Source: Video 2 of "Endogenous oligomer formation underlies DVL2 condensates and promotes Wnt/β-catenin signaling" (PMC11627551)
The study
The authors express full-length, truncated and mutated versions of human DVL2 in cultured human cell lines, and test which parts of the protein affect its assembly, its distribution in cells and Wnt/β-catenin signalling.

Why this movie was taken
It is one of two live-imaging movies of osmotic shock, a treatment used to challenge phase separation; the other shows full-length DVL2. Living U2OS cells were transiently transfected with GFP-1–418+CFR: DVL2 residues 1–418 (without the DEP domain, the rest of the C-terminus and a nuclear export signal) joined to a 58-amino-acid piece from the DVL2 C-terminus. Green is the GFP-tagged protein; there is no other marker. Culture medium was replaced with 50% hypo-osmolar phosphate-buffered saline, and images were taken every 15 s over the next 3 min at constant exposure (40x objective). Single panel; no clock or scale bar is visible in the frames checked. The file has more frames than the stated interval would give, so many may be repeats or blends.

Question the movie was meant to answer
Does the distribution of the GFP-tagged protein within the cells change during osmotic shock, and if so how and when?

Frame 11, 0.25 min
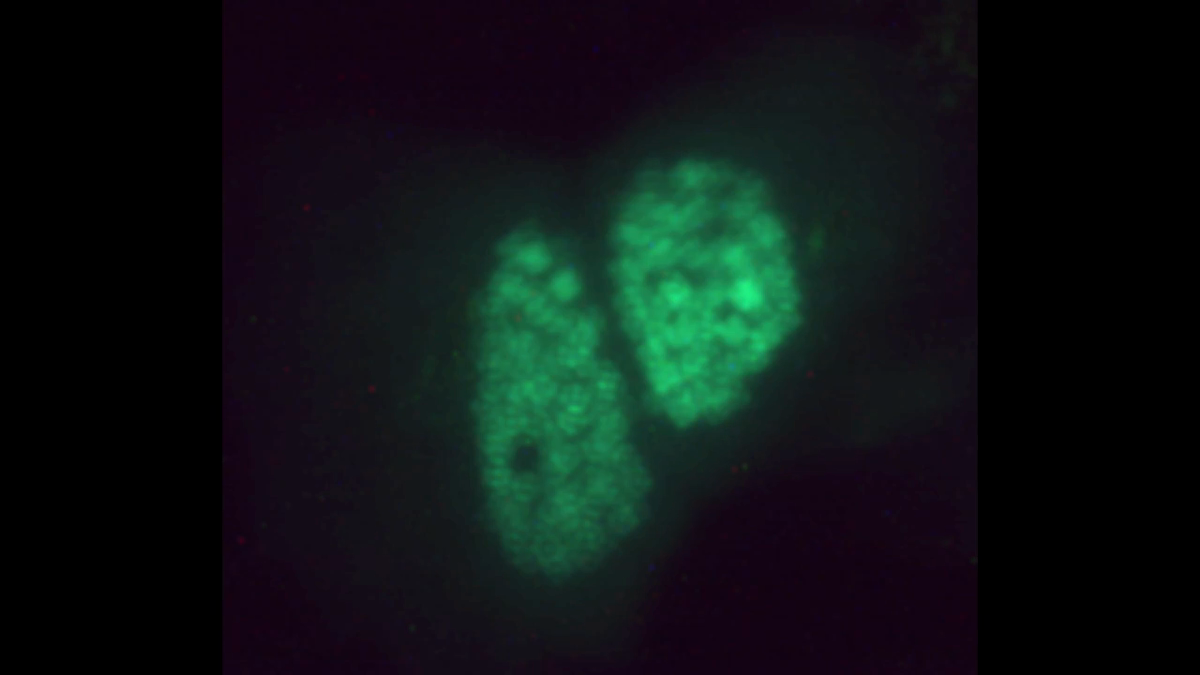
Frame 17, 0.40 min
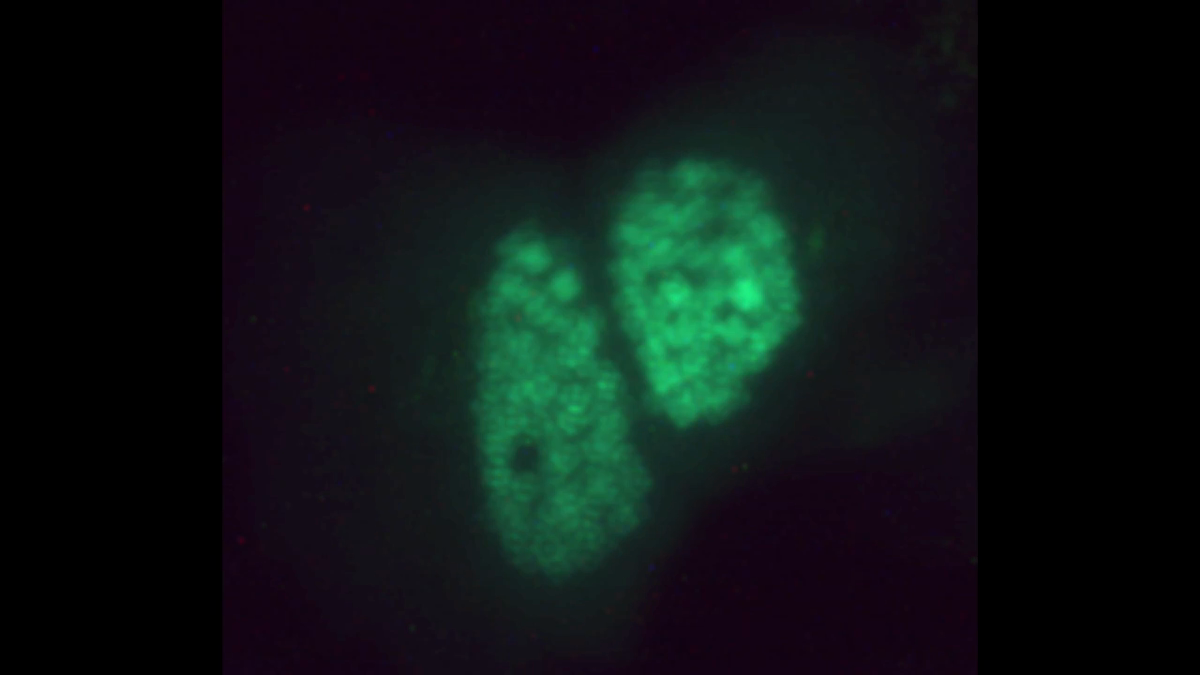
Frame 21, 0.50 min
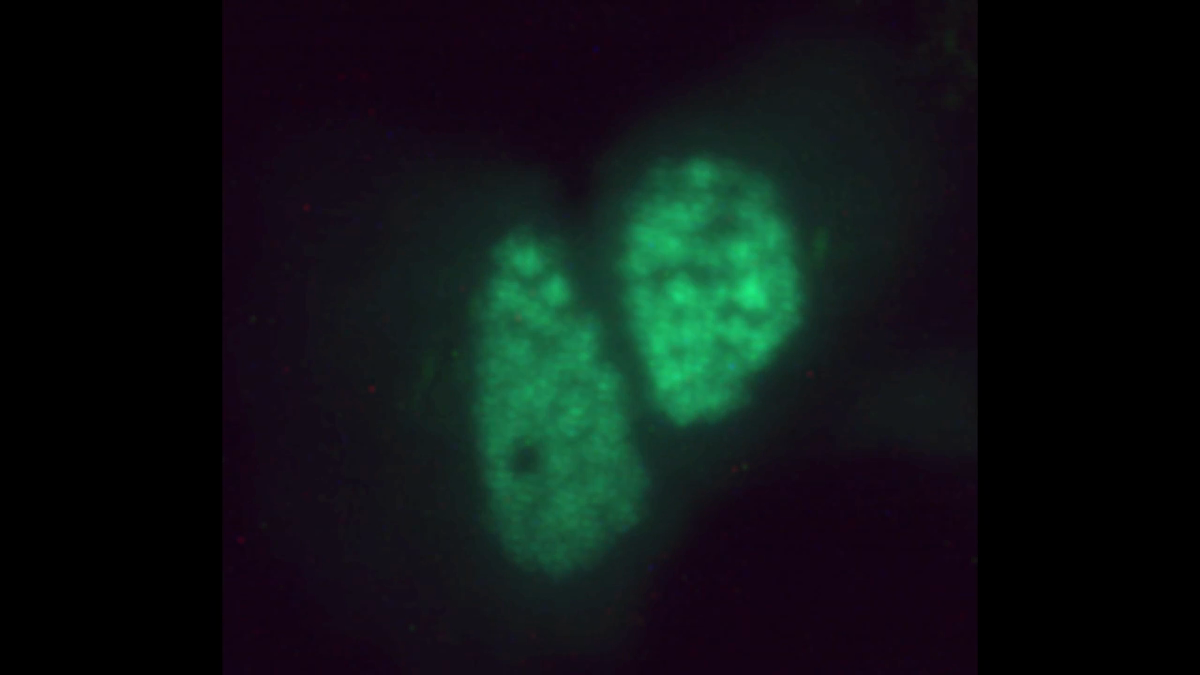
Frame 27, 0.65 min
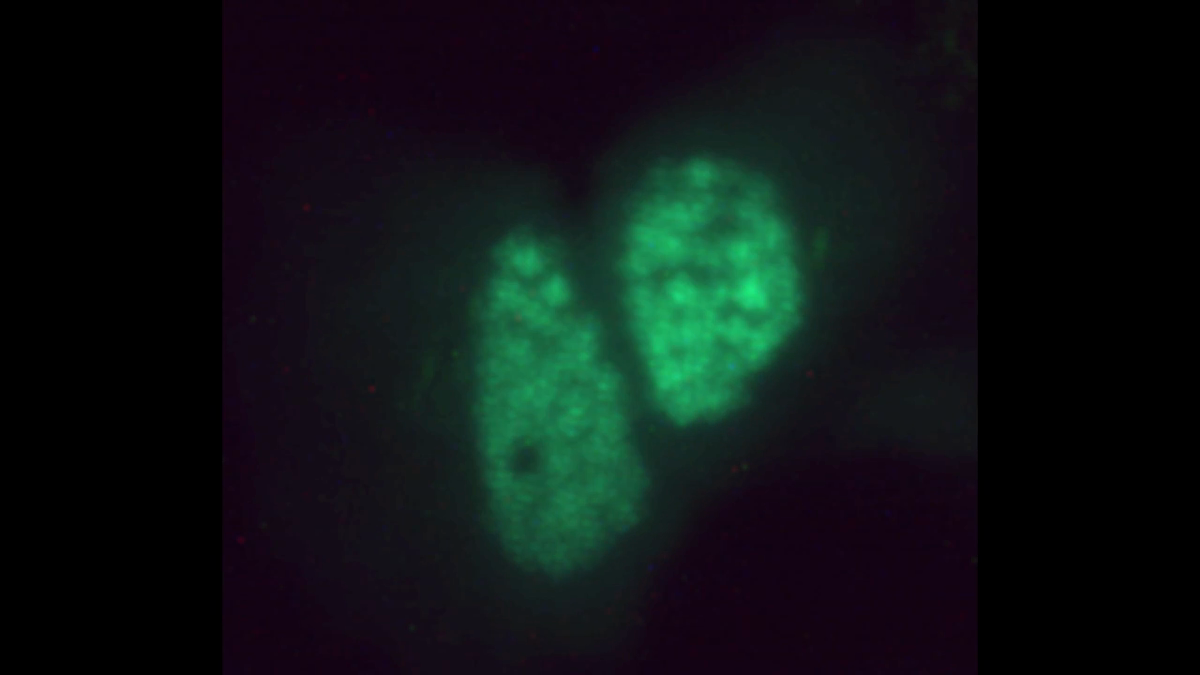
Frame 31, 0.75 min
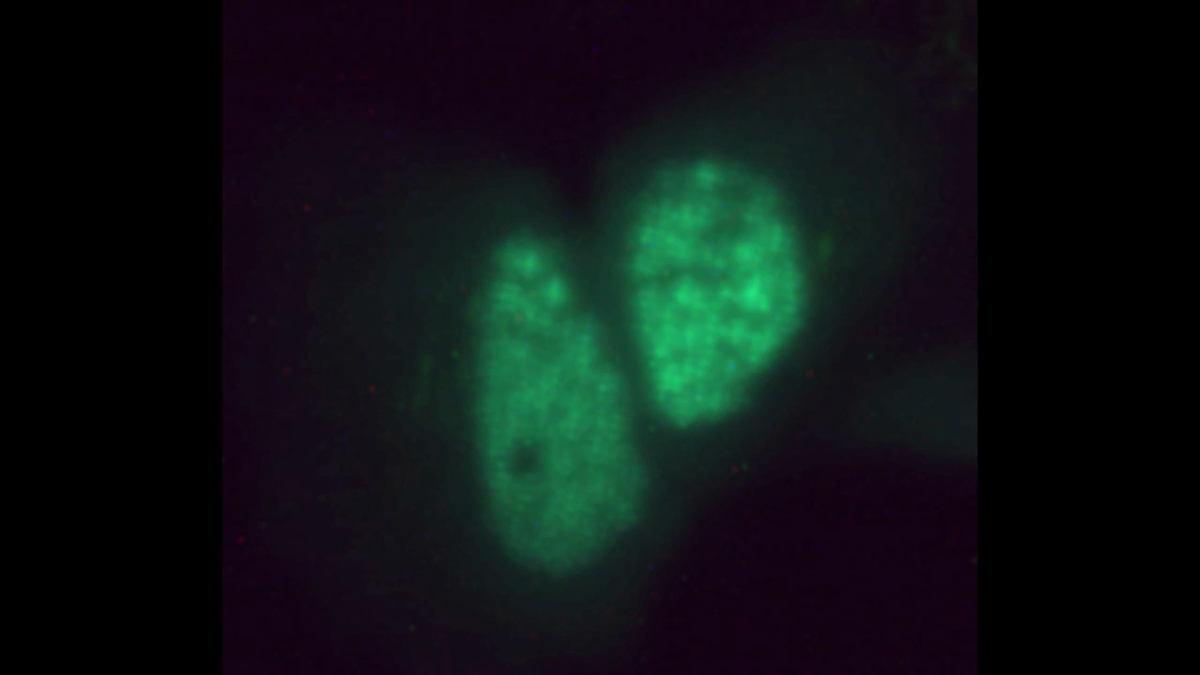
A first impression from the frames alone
The two brightest condensates turn into broad patches, then narrow back to compact spots. In the first post-shock exposure the two brightest condensates become patches about twice as wide. By about 1.0-1.25 min they are compact spots again at matching positions, and they then fade without broadening. A simply dissolving droplet should shrink or fade steadily, so broad then compact is unexpected. One reading is that the condensates swell with water or shed a loosely held shell, leaving a tighter core that dissolves slowly. The main alternative is a focus jump at the shock that later drifts back. Known: condensates can hold fractions of different mobility. Inferred: a core and shell in this construct.

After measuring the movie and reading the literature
Droplets widen then narrow; focus shift likely
After the fluid around two cells was replaced, two bright protein droplets looked over twice as wide and then narrow again, but the whole picture shifted and blurred at the same moment, so a focus change is the likeliest cause, although real swelling of the droplets was not ruled out.

In this movie, U2OS cells with GFP-tagged DVL2 1-418+CFR begin with many compact condensates in two nuclei. There are 13 real exposures. Seen: 2 of 2 bright tip condensates go from about 10 px wide to 24-25 px at the first post-shock exposure, narrow to 14-16 px at 1.0 min and 11-13 px at 1.5 min, then fade at steady width. The first reader's observation stands.

The cause is untested: no z-stack, bead or isosmotic exchange was recorded. A further test went partly against my own reading. If the whole image had blurred by the 12 px that suits the condensates, nuclear outlines should have widened to 32.2 and 28.5 px; they reached 19.1 and 16.0 px. They then kept softening while the tip condensates sharpened, so the old focus was not simply restored.

I still favour a change of imaged plane at fluid exchange, at about 60%. Broadening is not special to the tip pair: 17 of 17 tiles across both nuclei want the same 12-14 px blur. Light within 27 px of the 2 tip spots is conserved to about 3%. A jump of 11-17 px vertically accompanies the blur, and outlines soften on 14 of 16 rays. The microscope used a 40x/0.50 objective, medium was replaced, and no focus control is stated. Condensates and outlines at different depths could reconcile these facts; that is inference.

Real expansion followed by inward dissolution remains at about 25%. Patches have a median 1.85 times the predicted contrast at the best blur, a dark ring surrounds the tip patches, and peak brightness holds near 155-165 while width falls. Against it, the implied volume increase is at least 12-fold in 15 s. Bright and dim condensates share one blur size, but since they begin nearly equal in width, this does not exclude swelling. A shell around a stable core is about 7%: no two-part profile is resolved. Outside the tip, later compact spots cannot be shown to be the original ones (50% of 52 matched, against 37-44% in controls).

Video 1 gives weak help: spots broaden, but the needed blur is only 3-6 px, outlines barely change at first, and nothing re-narrows.

The paper reports dissolution. Its Figure 6C shows the broad state at 30 s without comment. The nearest opened work finds swelling before dissolution in polymer condensates in vitro. The useful result is a caution: condensate width and texture in this movie, including the 30 s panel, should not be read as a dissolution intermediate without focus-corrected stacks.

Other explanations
1. Condensates expand, then dissolve inward (about 25%; may add to defocus). For: points a-d above; peak brightness stays near 155-165 from f16 to f46 as width falls, as for a uniform drop shrinking from its edge; swelling before dissolution is known in vitro. Against: 2.3-3 times the width is about 12-27 times the volume in 15 s if starting widths are true sizes (they may be optically limited, which makes the needed growth larger); outlines soften and the field jumps too. Not decisive: bright and dim condensates share one blur size. Controls recover imposed 14/8 and 14/10 px differences (6 of 6 trials including equal ones), but starting widths are nearly equal (middle half 8.6-9.8 and 9.4-10.8 px), so swelling by a common factor would look similar.
2. Loose shell lost from a stable core (about 7%). For: 2 of 2 tip spots remain near their starting places and fade at constant width. Against: no two-part profile was resolved; about 10 px is also the usual starting width and may be the optical limit.
3. Different or re-formed objects after the shock (about 8%). For: outside the tip, f66 spots match f6 spots in 50% of 52, against 37-44% in 8 rotated controls. Against: 2 of 2 tip spots can be followed through every exposure.
4. Blended frames or display scaling: rejected.

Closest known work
Nearest: PMC11733949 (opened, passages): polymer condensates expand and then dissolve as salt rises. Same order of events; differs in being in vitro, salt-driven and at equilibrium, with a modest rise in condensate volume fraction in one system (5.5 to 7.5%), larger at higher polymer concentration, and not seen for short peptides. What would be left as new is swelling of a DVL2 condensate in a living nucleus under hypo-osmotic shock, which this movie does not establish.
PMC9655878 (opened): GFP-MxA condensates disassemble within 1-3 min in hypotonic medium and may reassemble at 7-15 min; same treatment and speed, but no broad-then-narrow step in the passages read.
PMC5014549 (opened): stress granules lose a shell, then clear a core; same idea as the first reader's, different granules and trigger.
PMC11627551 (source, opened): dissolution only. Six searches showed no report of this sequence.

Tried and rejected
Gaussian integrated intensity (17,000 to about 100,000) rejected as growth: the fitted background falls, and raw aperture totals are conserved. Disc and Gaussian blurs fit about equally (0.90 and 0.88), so kernel shape does not separate defocus from spreading. Best blur against f6 does not fall with time outside the tip and only to 8-10 px at it, which does not support a plain return of focus; dissolution and changing spots confound it. Cytoplasmic granules and debris as focus markers were uninformative. Spot matching outside the tip was close to the rotated null. The bright/dim test works on controls but cannot exclude swelling by a common factor.

